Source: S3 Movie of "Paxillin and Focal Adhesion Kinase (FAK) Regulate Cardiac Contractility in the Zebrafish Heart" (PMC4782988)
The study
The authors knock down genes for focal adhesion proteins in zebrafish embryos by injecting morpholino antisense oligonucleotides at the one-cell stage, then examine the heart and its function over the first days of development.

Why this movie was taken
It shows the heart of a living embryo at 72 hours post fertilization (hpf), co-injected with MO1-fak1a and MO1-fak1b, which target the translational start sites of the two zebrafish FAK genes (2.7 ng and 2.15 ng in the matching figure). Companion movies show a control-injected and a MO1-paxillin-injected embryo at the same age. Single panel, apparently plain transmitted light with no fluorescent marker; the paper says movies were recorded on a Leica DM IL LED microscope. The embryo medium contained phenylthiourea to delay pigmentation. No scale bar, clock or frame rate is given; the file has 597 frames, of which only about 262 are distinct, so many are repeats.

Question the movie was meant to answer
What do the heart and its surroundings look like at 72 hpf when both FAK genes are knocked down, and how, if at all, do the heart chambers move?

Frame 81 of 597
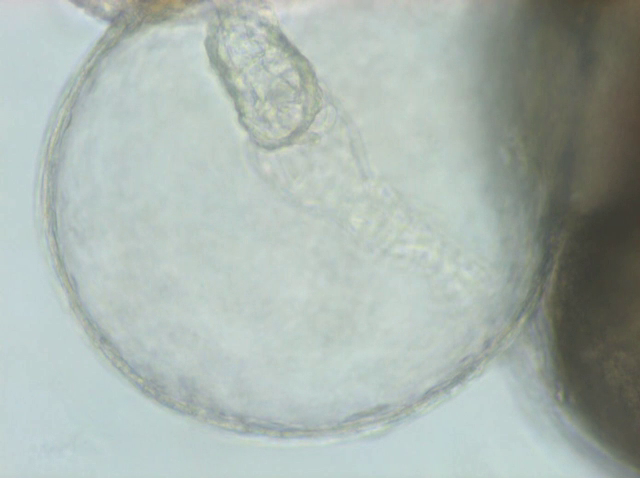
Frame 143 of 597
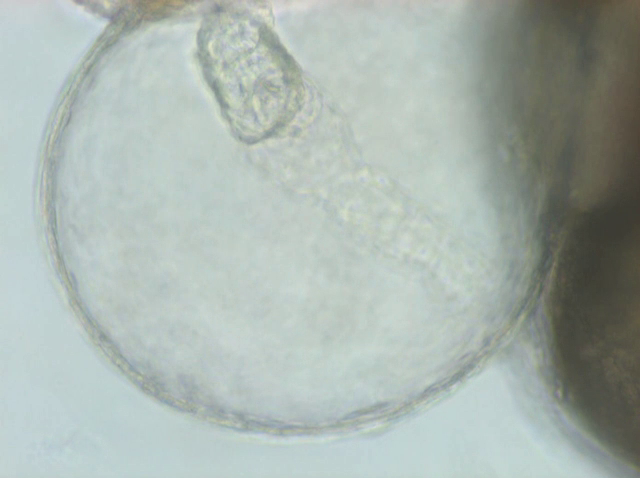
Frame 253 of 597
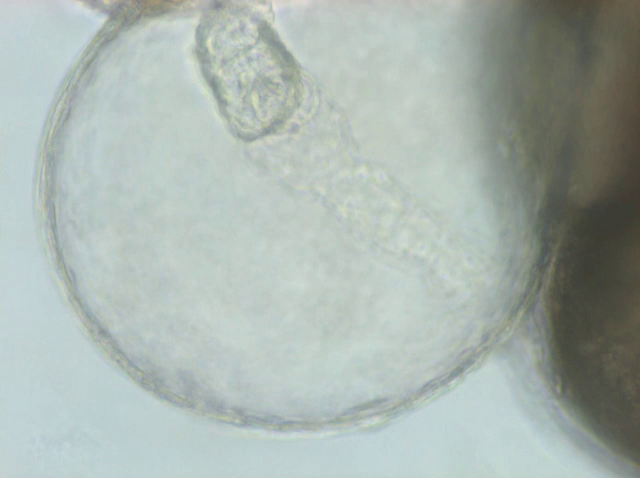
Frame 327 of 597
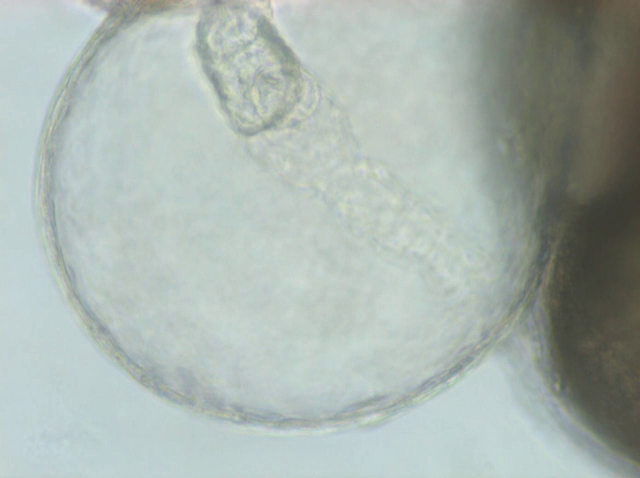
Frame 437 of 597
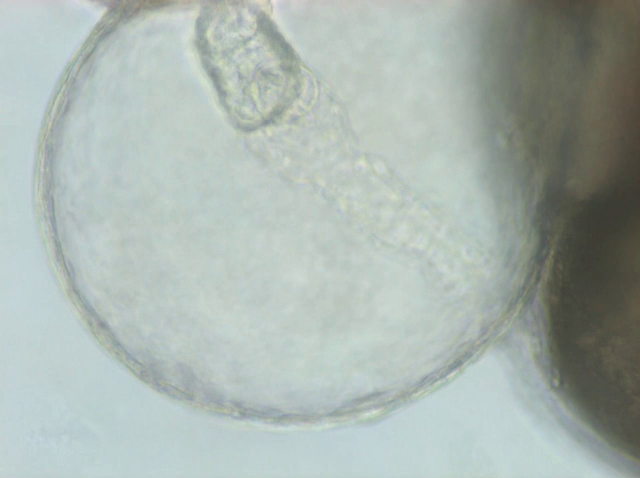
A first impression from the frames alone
One contraction wave takes most of a cycle to cross the stretched heart. Seen: the yolk-side atrium starts to bunch up while the outflow half of the ventricle is only just past its narrowest point (frames 79-81 and 594-595). Narrowing then passes through the canal-side atrium, the ventricle's atrial end and the outflow half. Known: a looped heart at this age contracts atrium then ventricle, with a delay at the canal. Inference: slow travel would make the heart behave more like a peristaltic tube. The cause could be immature or FAK-dependent slow conduction, a longer path due to stretch, or a normal delay that overlapping chambers hide in controls. With a wave this slow, two waves could be in the heart at once, and a slightly faster rate could make the atrium push against a contracting ventricle.

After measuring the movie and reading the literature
Slow heart squeeze, also in the control fish
In this one fish with FAK knocked down, the atrium starts to squeeze just after the far end of the ventricle is narrowest in 15 of 15 beats, most likely because the ventricle itself squeezes slowly for over half of each beat, as the one control fish's ventricle also does, rather than because a wave crawls along the heart.

What could not be tested. The claim needs the inflow-to-outflow delay in a control, or an electrical map. Neither is available: the control atrium is hidden, regional motion gave no usable atrial signal, and there is no clock. The mechanism is therefore untested, and everything below concerns one embryo per condition.

What is there. The first reader's ordering is real. The file repeats images, leaving about nine per beat. After drift correction and folding I traced the walls of both chambers. In 15 of 15 beats the yolk-side atrium reaches half-narrowing after the outflow end is narrowest, by 0.03-0.15 cycle, often less than one image interval.

Why a slow wave is not supported. Travel needs like compared with like. Narrowing sweeps the atrium from inflow (minimum 0.21) to mid-atrium (0.33). The ventricle begins to narrow at 0.42 near the canal and 0.49 near the outflow. Onset thus crosses the measured heart in about 0.45 cycle, mostly in atrium and canal. The rest is the ventricle's own squeeze, ending at 0.88-1.00. Comparing atrial onset with ventricular end adds contraction duration to travel time.

Control. In its two cleanly traced ventricular zones narrowing runs from 0.67 to 0.38 of the next cycle, 0.71 of a beat, and filling begins at 0.43-0.46. By 90-to-10% time it takes 0.41 and 0.55 cycle, against 0.38-0.50 in the FAK heart. So a long squeeze followed at once by filling is not peculiar to FAK loss. That filling marks atrial systole is inferred; in the FAK heart the two do coincide.

Against my reading. The paxillin ventricle narrows for only about 0.46 cycle and fills slowly. The FAK ventricle has a canal-first lag (0.07 at onset, 0.15 at half-narrowing) near the sampling limit; in the control, half-narrowing is outflow-first while late narrowing is canal-first, so a small ventricular lag specific to this heart cannot be excluded. The control outflow trace jumps near its minimum.

Known biology. Normal embryos relax faster than they contract (PMC2291041), and activation crosses the canal slowly and the ventricle rapidly (PMC4161048). Both fit. The source paper reports no timing (Figs 1, 3 and S3).

Aside. This ventricle still narrows 23-33% where Fig 3G reports 2.6% mean shortening, though the measures differ.

Verdict: observation confirmed in one embryo; interpretation not supported; probably ordinary.

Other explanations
1. FAK- or stretch-dependent slow conduction, whole heart: about 10%. Near-synchronous ventricular onset (1 of 1 FAK embryo) speaks against it; a longer atrial or canal delay is untested.
2. Canal-to-outflow peristalsis in the ventricle: about 8%. For: canal leads outflow by 0.07 (onset), 0.15 (half-narrowing), 0.12 cycle (minimum). Against: near the 0.11-cycle sampling limit. The control gives mixed order: half-narrowing is outflow first (0.92 vs 1.01), late narrowing canal side first (1.19 vs 1.43), so it does not settle whether a canal-first lag is FAK-specific.
3. Passive pull or tilt: about 5%. Ventricular widening (0.09-0.25) coincides with atrial narrowing and with bodily swing of the ventricle, so some width change may not be active.
4. Display artefact of held frames: under 2%; order recurs in 15 of 15 beats.

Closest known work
Nearest: PMC2291041 (opened): in normal 2-5 day embryos ventricular relaxation is significantly faster than contraction. Same: slow narrowing, fast widening. Differs: no atrium, no FAK loss.
PMC4161048 (opened passages): voltage starts in the atrium, crosses the AV canal slowly and spans the ventricle rapidly. Same: near-synchronous ventricular onset after a delay. Differs: electrical, normal fish.
PMC3751826 (opened): peristaltic atrium and simple ventricular contraction, at 20-30 hpf. Same: sweep in the atrium only. Differs: younger.
PMC5747520 (opened passages): region-specific conduction speed, discontinuity at the canal, 36-52 hpf.
PMC4782988 (source, opened): no timing.
Left as new: only the phase numbers for one FAK morphant.

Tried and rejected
Fixed-line kymographs were spoiled by the swinging ventricle and drift, so I used drift-corrected folded edge tracing. Motion energy by region gave no separable atrial signal in control or paxillin movies. Edge tracing jumps near the canal end (control quarter 3, paxillin quarters 2-3; not used) and at the control outflow quarter around phase 0.46-0.50, so that quarter's minimum (0.50, narrowing 0.88 cycle) is doubtful and no longer carries the argument. Withdrawn from my first version: that the control narrows at least as long by every measure, and that it shows a larger canal-to-outflow spread in the same order. Searches on FAK and conduction, edema and stretched hearts and peristaltic delay found no report of slow conduction in FAK-deficient hearts.

